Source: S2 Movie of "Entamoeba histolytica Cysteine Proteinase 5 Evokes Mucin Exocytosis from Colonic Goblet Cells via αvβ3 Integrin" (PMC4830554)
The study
The authors put the gut parasite Entamoeba histolytica on LS174T cells, a human colonic adenocarcinoma line with a goblet cell phenotype, and test which parasite component and which host signalling proteins are involved in mucin release.

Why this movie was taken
It is one of four live-imaging movies of the kinase PKCδ. LS174T cells were transfected with EGFP-tagged PKCδ (green, shows where the kinase is) and 24 h later infected with live amoebae silenced for cysteine proteinase 5 (EhCP5-), labelled with CellTracker Blue (blue). The companion movies use wild-type amoebae, a kinase-dead PKCδ mutant with wild-type amoebae, or the PKC agonist PMA. Single panel. The printed clock runs from 0 to about 8 min 4 s over 135 frames, about 3.6 s apart if evenly spaced. Scale bar 6.40 µm. When the amoebae were added relative to clock zero is not stated.

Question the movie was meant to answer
Does the distribution of PKCδ inside the host cell change in the presence of CP5-silenced amoebae, and if so, when and where?

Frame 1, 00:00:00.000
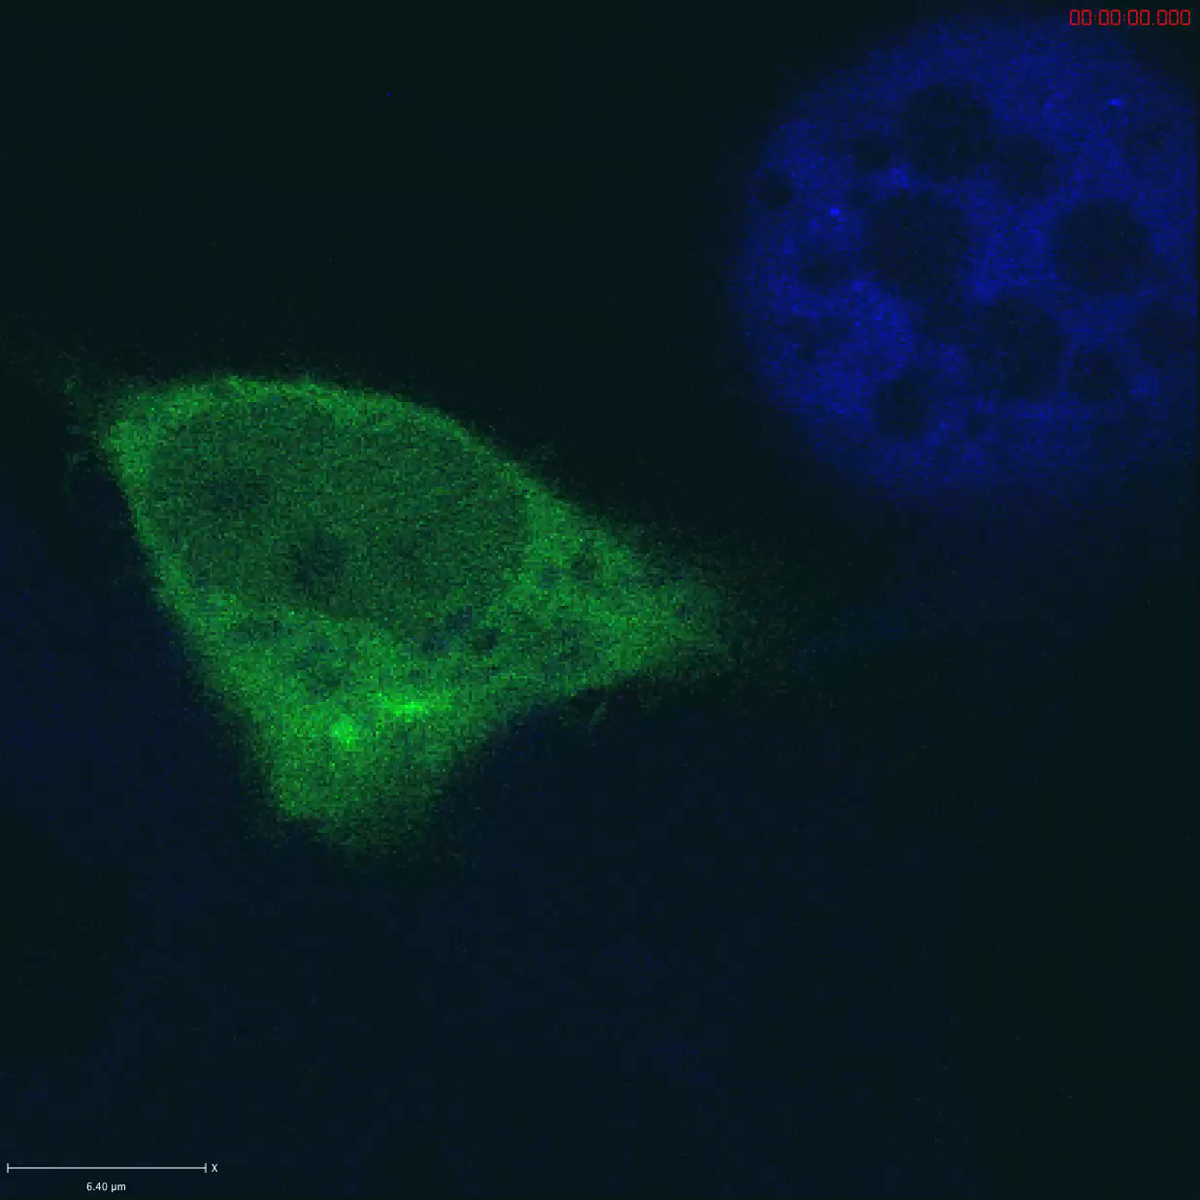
The host cell is a goblet-like LS174T cell carrying EGFP-PKCδ, and its neighbour is a CP5-silenced amoeba. Goblet cells store mucin in granules and release it when a stimulus drives the granules to fuse with the plasma membrane. PKCδ is a calcium-independent kinase: in other cells it waits in the cytosol until diacylglycerol, made in a membrane by phospholipase C, binds its C1 domains and holds it there. Its move to the membrane is therefore a readout of activation. CP5 carries an RGD motif reported to bind host integrin, so silencing it tests whether the kinase still responds without that signal.

At clock zero PKCδ looks mostly unrecruited. It fills the cytoplasm, is weaker in the large nucleus and weakest in probable nucleoli, and forms no sharp continuous rim at the cell edge. The brighter band beside the nucleus is probably just a thin layer of cytoplasm. Two bright patches lie in the cytoplasm below the nucleus, perhaps kinase on Golgi or other internal membranes, or an overexpression aggregate. Small unlabelled spots may be granules or other vesicles that exclude the kinase.

The amoeba is rounded, full of dye-excluding vacuoles, and several micrometres from the host cell in this plane; contact above or below cannot be excluded.

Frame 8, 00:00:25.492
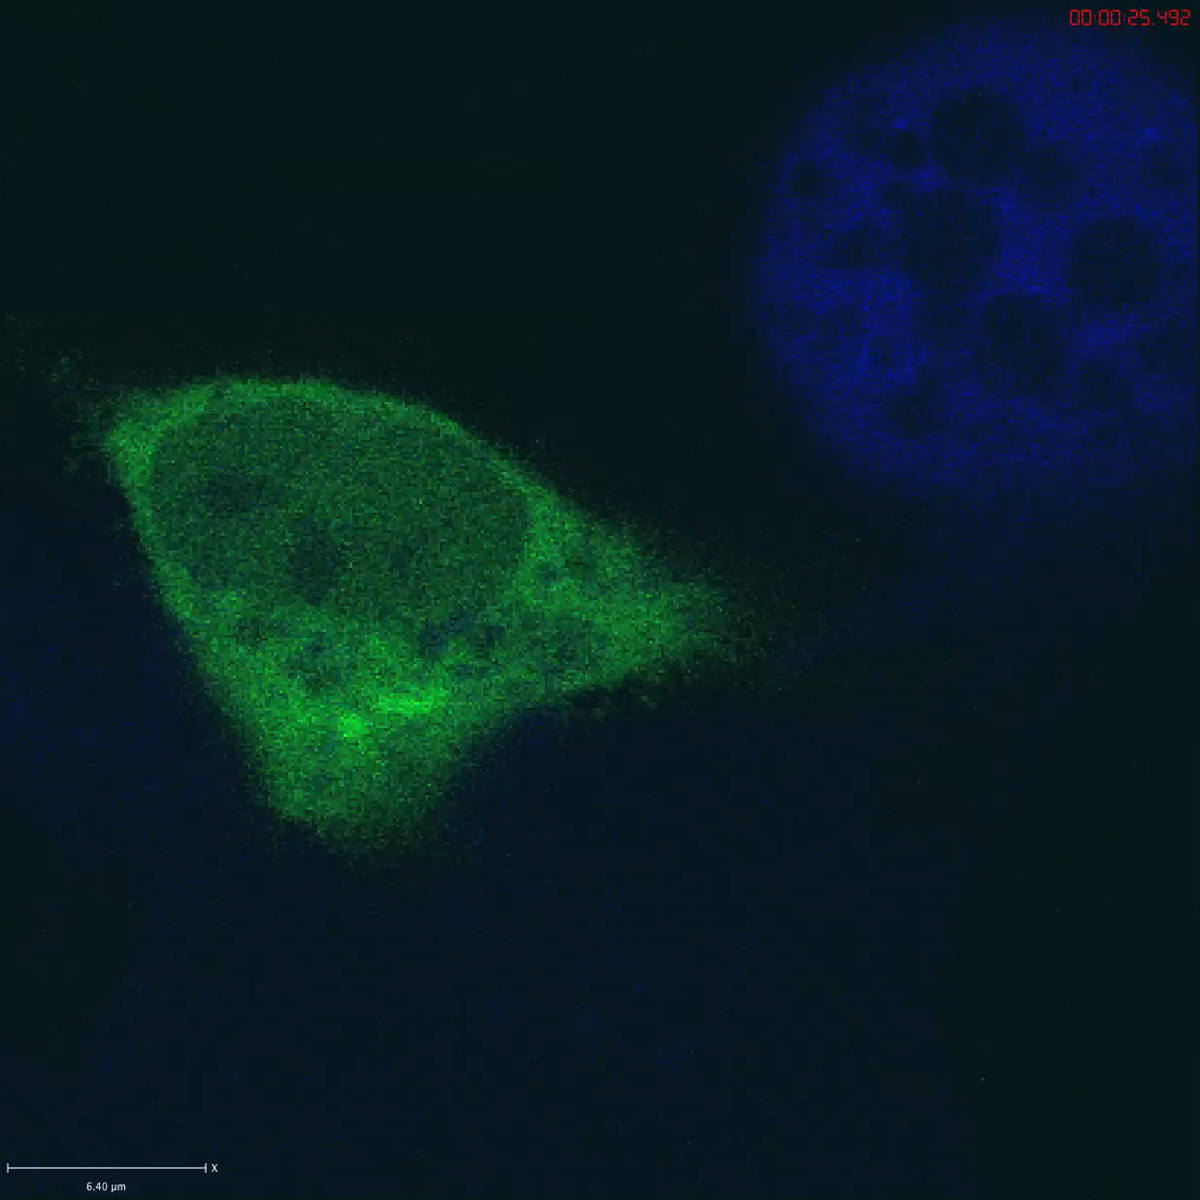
PKCδ has still not been recruited to the plasma membrane. The kinase keeps filling the cytoplasm, stays weaker in the nucleus and builds no rim, even along the edge facing the amoeba. In other cells, diacylglycerol can pull C1-domain proteins to membranes within seconds to minutes, so 25 s without a shift argues against a strong early signal but does not rule out a later one. The two bright patches below the nucleus persist and move only slightly, which fits kinase on a stable internal membrane or an aggregate better than a fresh burst of recruitment.

The amoeba is the more active partner. Its near edge and the vacuoles behind it shift up to about 1 µm away from the host cell, mostly in the second half of the interval, while vacuoles deeper in the body move less. That uneven movement suggests cytoplasmic flow or a small shape change, probably driven by actomyosin, though rolling is possible. It makes no visible contact, so the host cell's calm may simply reflect lack of contact rather than loss of CP5.

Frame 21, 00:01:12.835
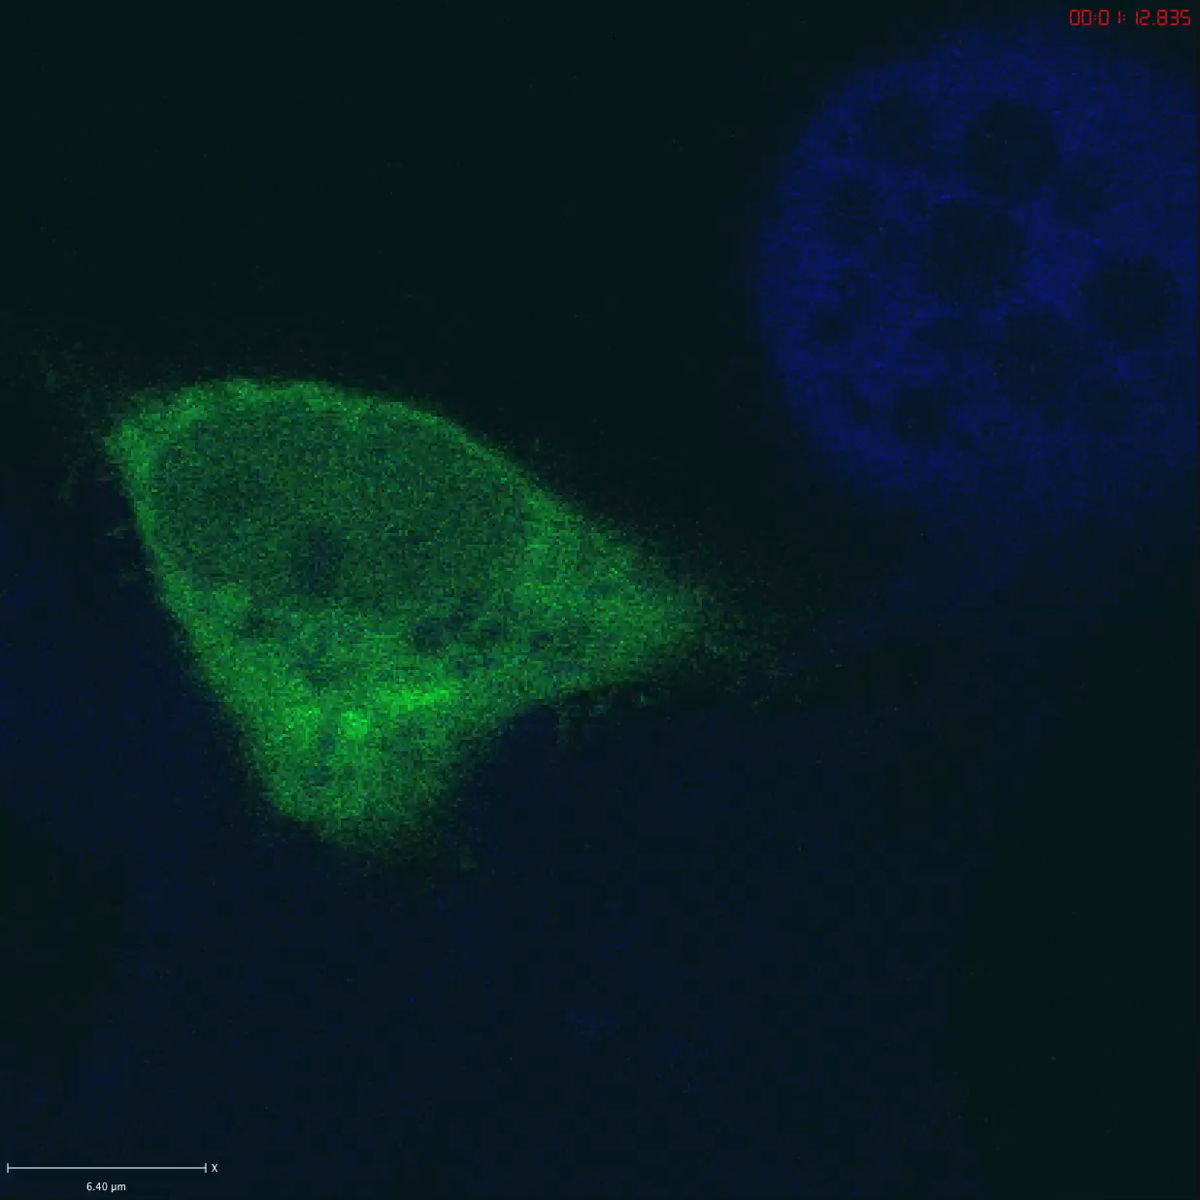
PKCδ stays cytosolic past one minute. It builds no continuous line at the host cell's edge, including the arm pointing at the amoeba, so there is still no sign of diacylglycerol capturing it at the plasma membrane. The two bright patches persist, and a weaker third spot becomes visible beside them late in the interval. This is probably the same internal compartment shifting through the optical section, though slight local recruitment is possible. The nucleus's boundary looks softer, but a small focus change explains that better than kinase entering it. Fine, faint processes at the cell's margins, probably filopodia or retraction fibres, change slightly, so the cell is not inert.

In the amoeba, large vacuoles travel roughly 1 µm, while its near edge now stays almost in place. Smaller vacuoles rearrange or leave the plane. This supports internal cytoplasmic flow, although slow rolling remains possible. The gap to the host persists, so contact-dependent signalling is still untested in this plane.

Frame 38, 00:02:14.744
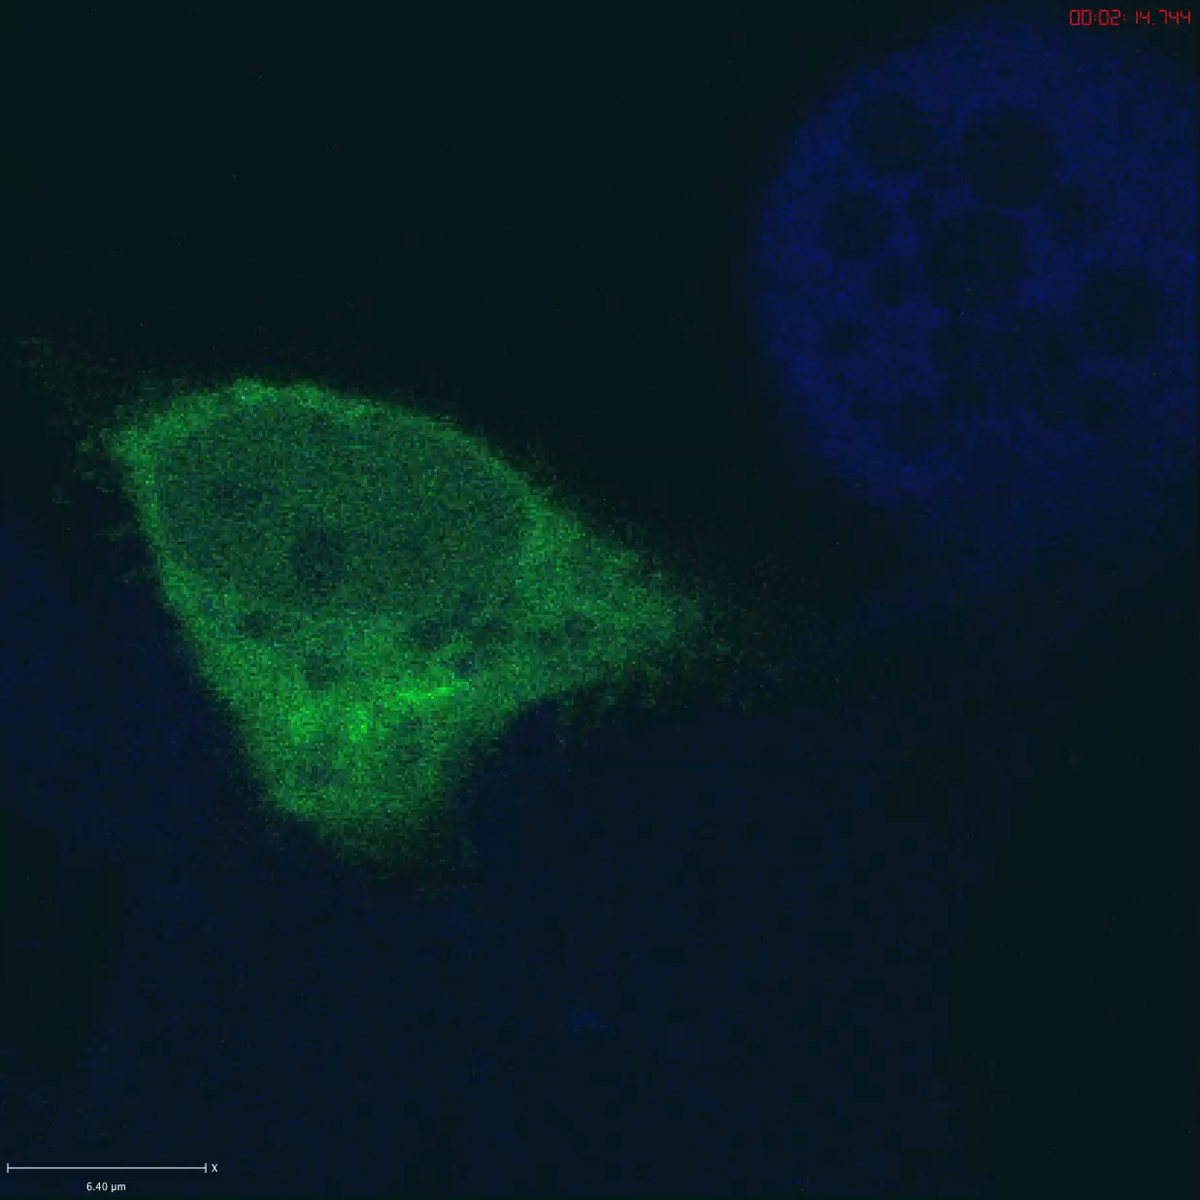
PKCδ remains unrecruited at the plasma membrane past two minutes. The kinase still fills the host cytoplasm and stays weaker in the nucleus, whose boundary is crisp again, which supports a focus change rather than nuclear entry as the cause of the earlier softness. No continuous rim forms, even on the arm facing the amoeba.

Inside the cell, the third spot holds and sharpens slightly, from about 1.55 to 1.65 times the nearby cytoplasm, while the original compact patch stays brighter at about 1.8. The two now stand side by side, roughly 1.7 µm apart. Two separate bodies explain this better than one patch that moved; either kinase is gathering slowly on the second or it is rising into the optical section. Unlabelled spots beneath the nucleus persist, some more distinct, with no sign of granules moving to the surface.

The amoeba keeps its near edge almost in place while small vacuoles appear, vanish and shift around larger ones, consistent with continued internal flow without directed migration. Its sharp body stays apart from the host, but a faint haze extends toward the host's arm. This may be out-of-focus amoeba, so contact outside this plane remains possible.

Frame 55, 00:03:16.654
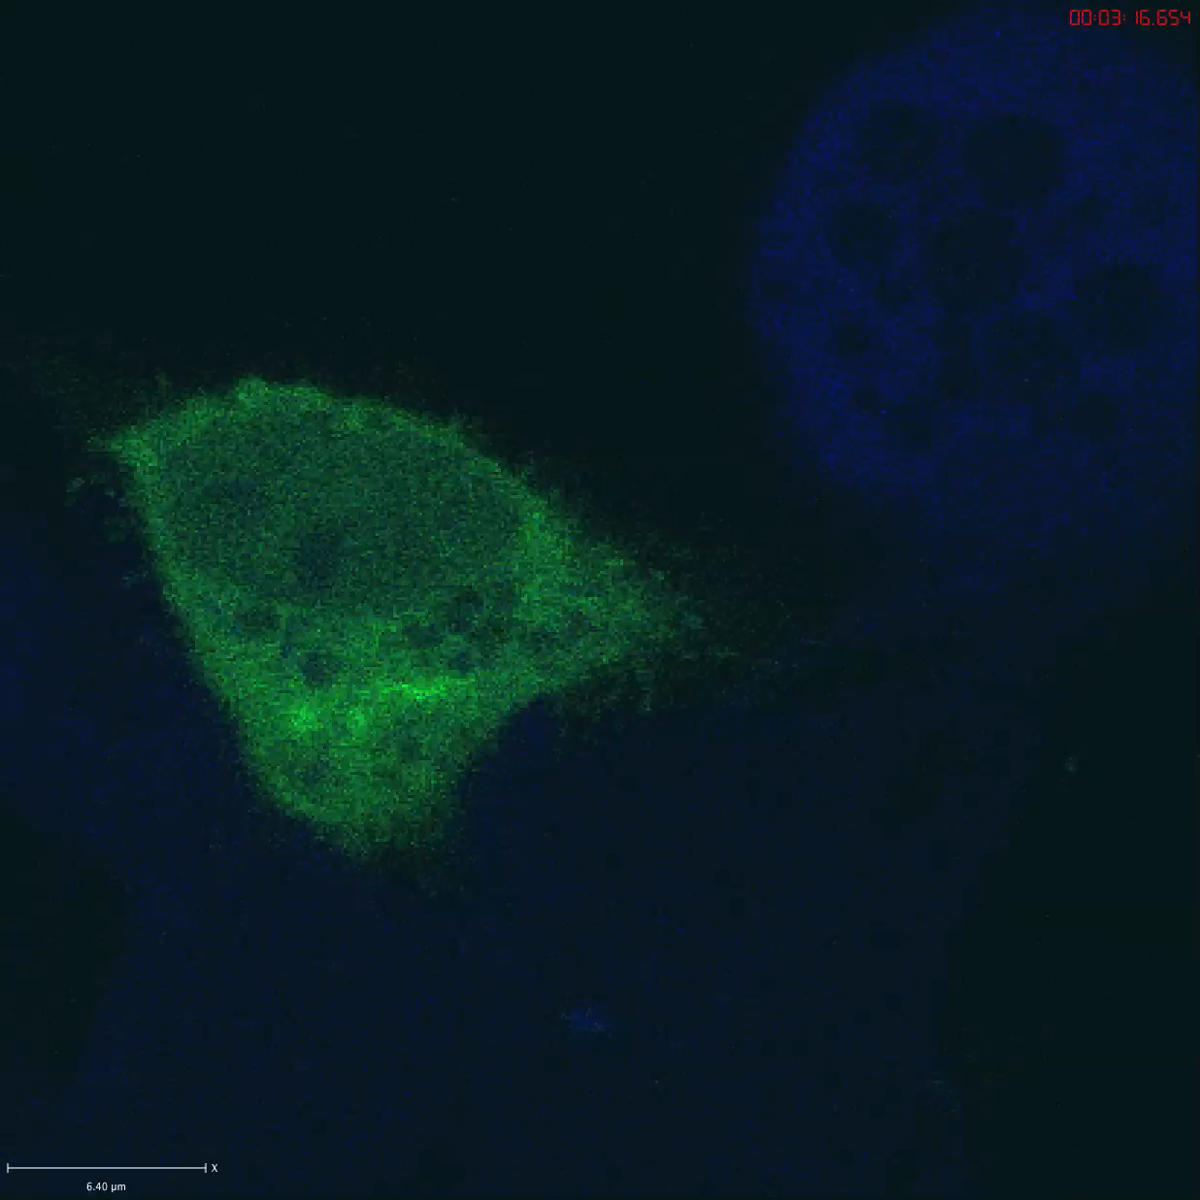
PKCδ remains cytosolic past three minutes, so diacylglycerol still shows no sign of capturing it at the plasma membrane. The kinase stays weaker in the nucleus, and neither the margin over the nucleus nor the arm facing the amoeba forms a continuous rim.

The internal pool does change. The third spot overtakes the original compact patch at about 2:30 and ends at about 1.7 times the nearby cytoplasm, while the original falls from about 1.8 to 1.6. Neither travels, and bleaching should dim both alike, so kinase may be leaving one membrane body and gathering on another, or the two may be passing through the focal plane in opposite directions. The elongated patch stays bright.

The host's surface is also remodelling. A rounded, kinase-filled bump under 1 µm wide stands out on the margin over the nucleus, and the arm frays and draws back by about 0.6 µm in this plane, probably through actin-driven activity or a small focal shift. Unlabelled vesicles shift by fractions of a micrometre without a clear move toward the surface, so no granule release is evident.

The amoeba holds its position while its vacuoles rearrange, and the gap to the host persists in this plane. The faint haze seems to belong partly to a broad, dim layer bordering the host, possibly untransfected neighbouring cells, so it is weak evidence for amoeba contact.

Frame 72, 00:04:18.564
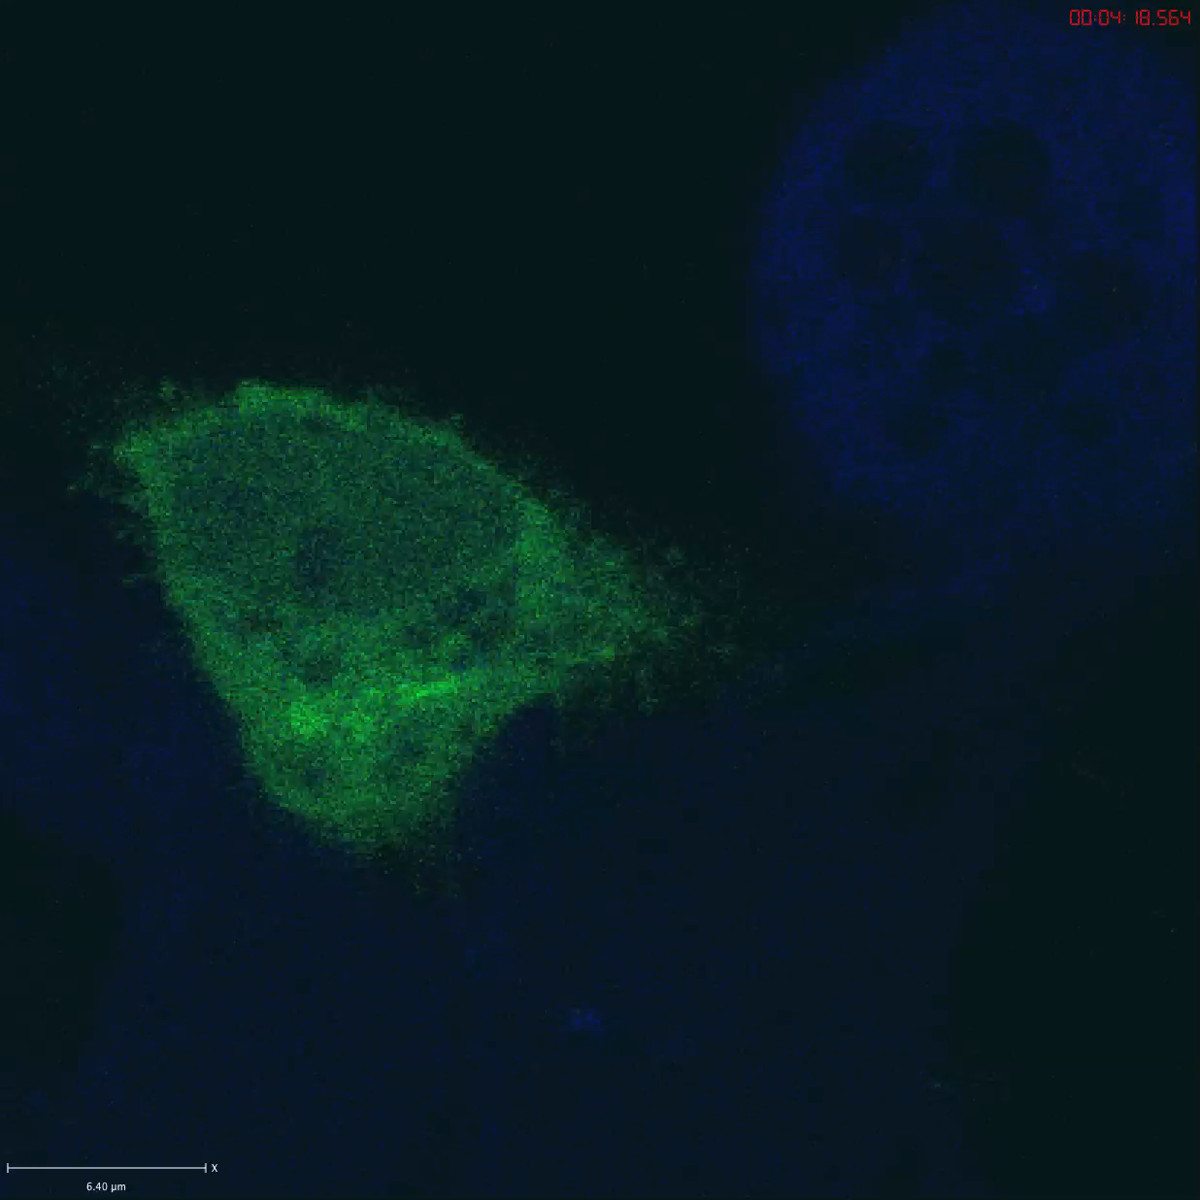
The host cell still keeps PKCδ in its cytosol past four minutes, with no sign of sustained diacylglycerol capture at the plasma membrane. The kinase stays weaker in the nucleus, and the slightly brighter band along the nucleus's outer side remains patchy and as wide as the thin cytoplasm there, so it is not a recruited rim.

The newer compact spot stays the brightest of the two and widens slightly, while the original patch nearly merges with the cytoplasm. The whole EGFP signal is bleaching, but this spot still gains a little on the cytoplasm around it, so the exchange between the two bodies persists rather than flickers. Beneath it, an unlabelled vesicle about 1 µm across begins to widen. Other vesicles jostle under the nucleus without moving toward the surface. Rounded bumps become more numerous along the margin over the nucleus.

The amoeba's near edge moves at most about 0.3 µm toward the host while its large vacuoles drift by up to about 1 µm and smaller ones leave the plane, so its cytoplasm is still flowing. Below its body, the faint dye haze toward the host's arm becomes a little more distinct. This could be a thin, out-of-focus amoeba extension or dim neighbouring cells; contact remains unproven.

